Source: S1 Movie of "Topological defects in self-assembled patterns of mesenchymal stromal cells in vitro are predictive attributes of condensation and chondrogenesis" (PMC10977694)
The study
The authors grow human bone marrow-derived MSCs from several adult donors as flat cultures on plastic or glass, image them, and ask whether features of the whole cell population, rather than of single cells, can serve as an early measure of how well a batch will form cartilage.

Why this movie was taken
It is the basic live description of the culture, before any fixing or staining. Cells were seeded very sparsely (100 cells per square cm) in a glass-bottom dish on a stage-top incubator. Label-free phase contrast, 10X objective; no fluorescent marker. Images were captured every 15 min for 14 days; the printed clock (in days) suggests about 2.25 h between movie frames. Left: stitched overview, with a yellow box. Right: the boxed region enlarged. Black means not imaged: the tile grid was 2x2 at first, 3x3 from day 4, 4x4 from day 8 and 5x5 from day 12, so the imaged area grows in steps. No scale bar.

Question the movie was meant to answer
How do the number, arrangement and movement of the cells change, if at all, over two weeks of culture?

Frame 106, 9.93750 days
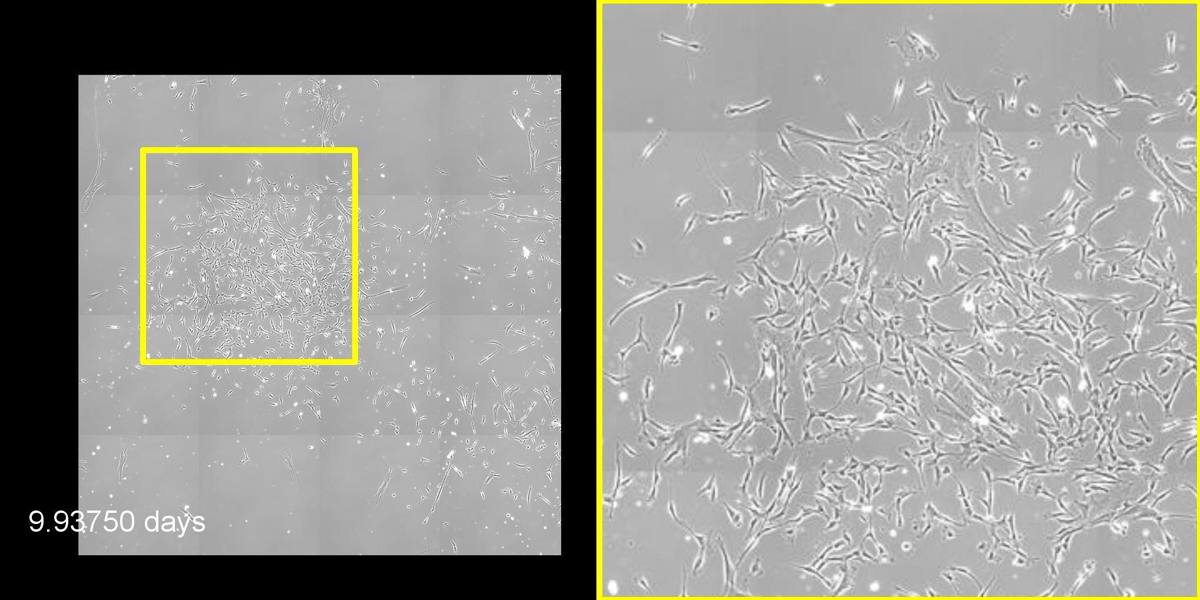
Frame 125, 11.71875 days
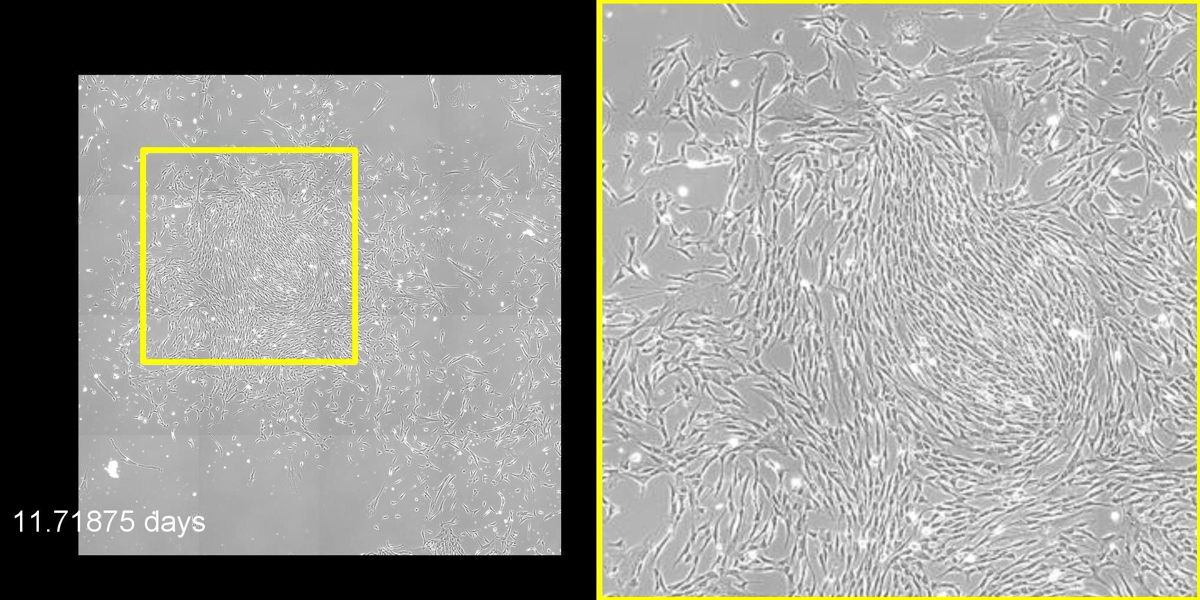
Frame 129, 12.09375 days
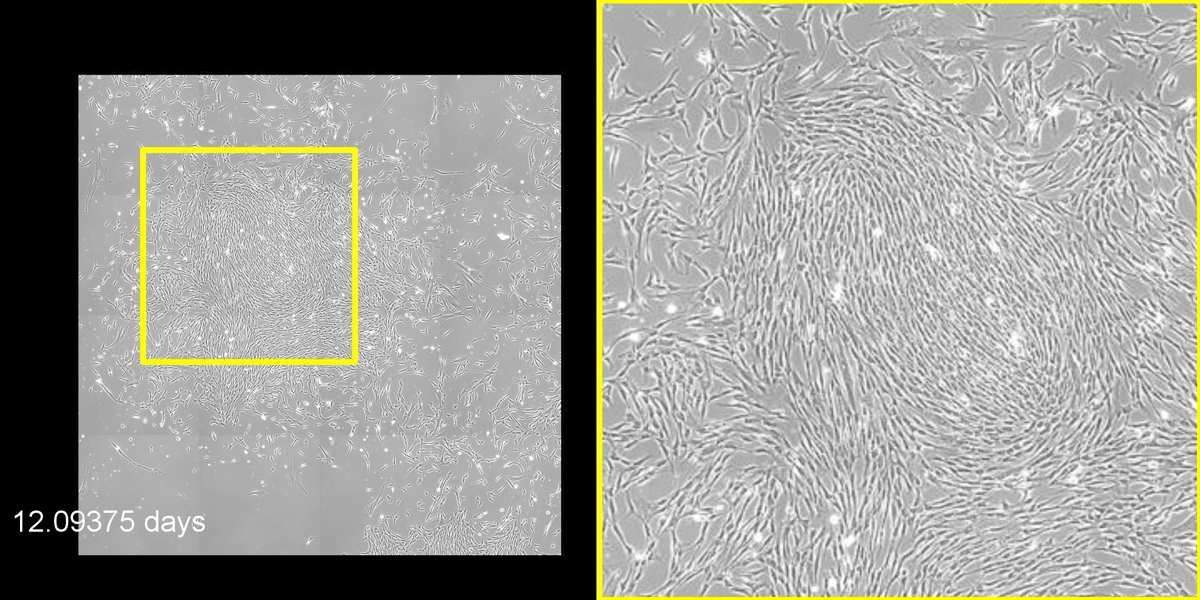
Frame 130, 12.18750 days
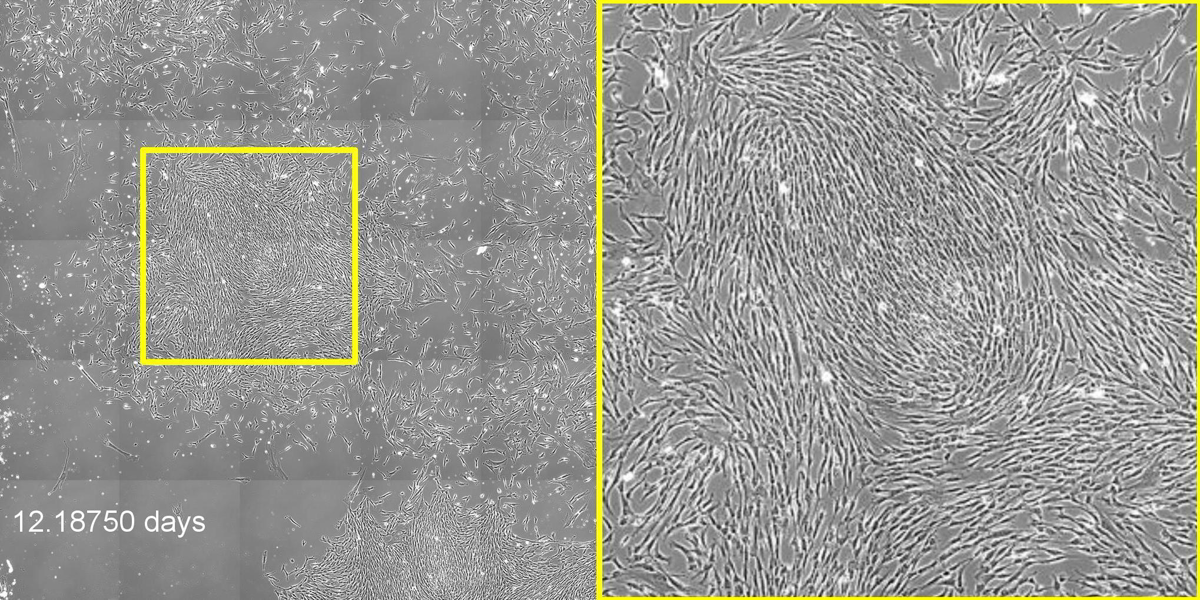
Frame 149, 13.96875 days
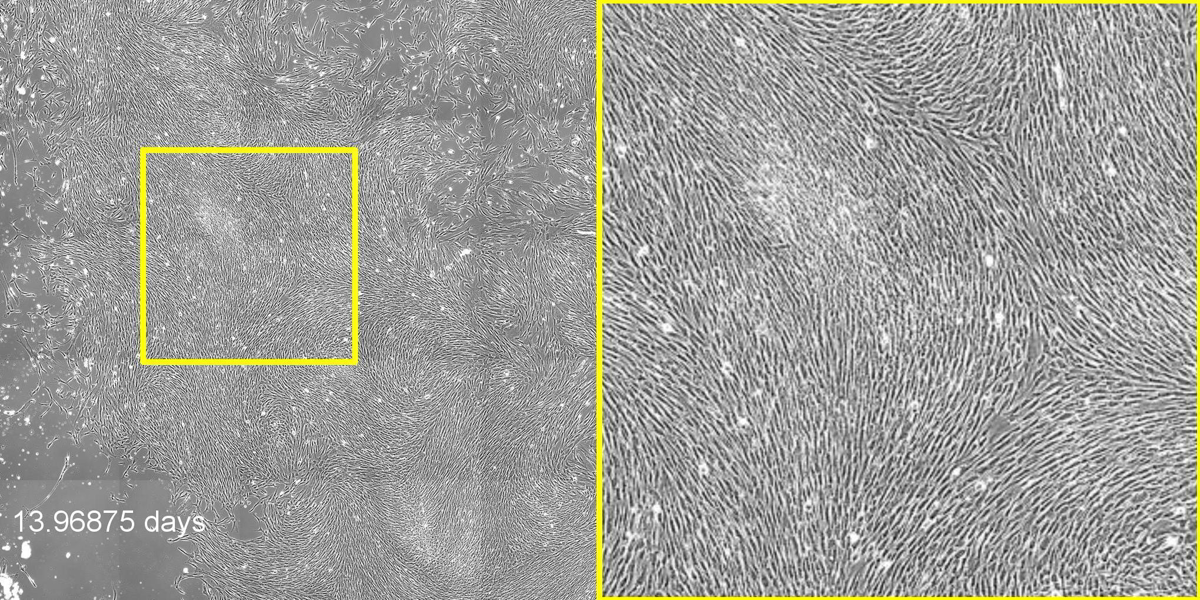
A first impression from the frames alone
A bright, indistinct patch forms in the packed core, then softens rather than growing steadily. Seen: a faint patch near day 12.4 is joined or replaced by a broader one that is strong at days 13.1 to 13.5, drawn out along the stream, and softer by day 13.97. The separate lower colony has a similar patch, so this is not a one-off. Inference: cells are probably shortening, tilting or piling up under compression, perhaps a condensation-like state that partly relaxes. Cells in a plain flat culture might do this before any chondrogenic cue, which matters because the study wants an early population-level sign of cartilage potential. Phase contrast cannot prove layering.

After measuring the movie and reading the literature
One bright cell patch outlasts a nearby swirl
In one dish of flat stem cells, one bright patch (the only one of two that could be followed clearly) formed inside the bend of a swirl and was still there about nine hours after that bend had smoothed out.

What cannot be settled comes first. The movie has no nuclei, height or markers, so piling up and condensation identity are inferences, and inflow could not be established.

The bright patch itself is real, in 2 of 2 dense colonies of one dish. In the main colony it climbs out of the sheet's texture at about days 12.7-13.1 and levels off near day 13.15. The dark gaps between cells fill in and fine contrast drops, as expected from crowded or overlapping cells. Bare substrate stays still while the patch moves, so stage, lamp and seams do not explain it. S2 is the same recording and adds no replicate.

The first reader's details hold in part. The early faint patch may be the same object drifting, but is only about three noise units high. The late softening is 8% in the hourly movie and 24% between two S1 frames; the outline does not shrink, and the lower patch does not relax. Compression and release is therefore weakly supported.

The source paper largely explains the object. The patch lies inside the open bend of a comet-shaped (+1/2) defect, like the nuclear clusters of Fig 2 and S1 Fig, which carry condensation markers in growth medium. Two measurements fit less well. When bright, the patch is about 100 pixels from the defect core. Cell spacing is tighter there only before it is bright. It also outruns its own texture, so it is not simply carried along.

What I did not find reported is the order of events. A -1/2 partner closes on the +1/2, and both are gone from every loop by day 13.55, while the patch remains to day 13.93. The exact time of loss depends on smoothing, and brightness levels off before it. This is 1 of 1 clearly trackable patch; the lower colony is ambiguous. In myoblasts layers arose at stationary defects, while moving ones annihilated. Here one patch formed beside a moving defect and outlived it, with no convincing crossed layer. Any causal link is untested. If it recurs in other wells, counts of defects late in culture would miss some aggregates, which matters for a paper that uses alignment as a stand-in for condensation.

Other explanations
1. One layer of taller, shorter cells, without overlap (15-30%, overlaps with the best explanation): the early tighter spacing fits; phase contrast cannot exclude it.
2. Crisscross bilayer as in myoblasts (about 10%): perpendicular power is raised (0.16 against 0.08-0.09) but 8-10% of random windows reach it and the angular spectrum has one peak.
3. Compression that then relaxes (about 15%): for, dimming of 8-24%; against, no shrinkage of area, and the lower patch does not relax.
4. Focus, lamp or debris artefact (under 5% for the patch): it moves in the direction of the cell texture while substrate stays fixed. The final dimming alone could be focus.

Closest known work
NEAREST: PMC10977694 (source, opened): same cells, aggregates at +1/2 defects with condensation markers, fixed time points only.
PMC10019763 (opened, passages): C2C12 myoblasts; motile +1/2 defects move tail-first and annihilate, and layers nucleate at stationary ones (14 of 15). Here 1 patch formed beside a moving defect that then disappeared, without clear crisscross.
PMC8470239 (opened, passages): adipose MSC sheets form condensed areas by days 12-14, filmed live; the passages read do not treat defects.
PMC10372565 (opened, passages): fibroblast density rises at imposed +1 defects, attributed to shape-dependent division.
LEFT AS NEW: the live order of events for 1 patch, namely defect nearby, patch grows, defect pair lost, patch remains.

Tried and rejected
Frame-by-frame PIV: correlation about 0.2, near the noise floor, unused. Ensemble correlation recovered a known shift (3,-5) and gave 0.03 for pairs 15 h apart; several flanking windows were unreliable, so convergence was not established. Dominant crisscross bilayer: not supported. Brightness maxima before day 12.8 were often round bright cells, so a dark-gap measure was added. Lower-colony defects as a replicate: too scale-dependent. S2 as an independent repeat: same data. Searches found no closer paper on MSC aggregates outliving a defect; the neural-progenitor search returned nothing relevant, so absence from print is weakly tested.

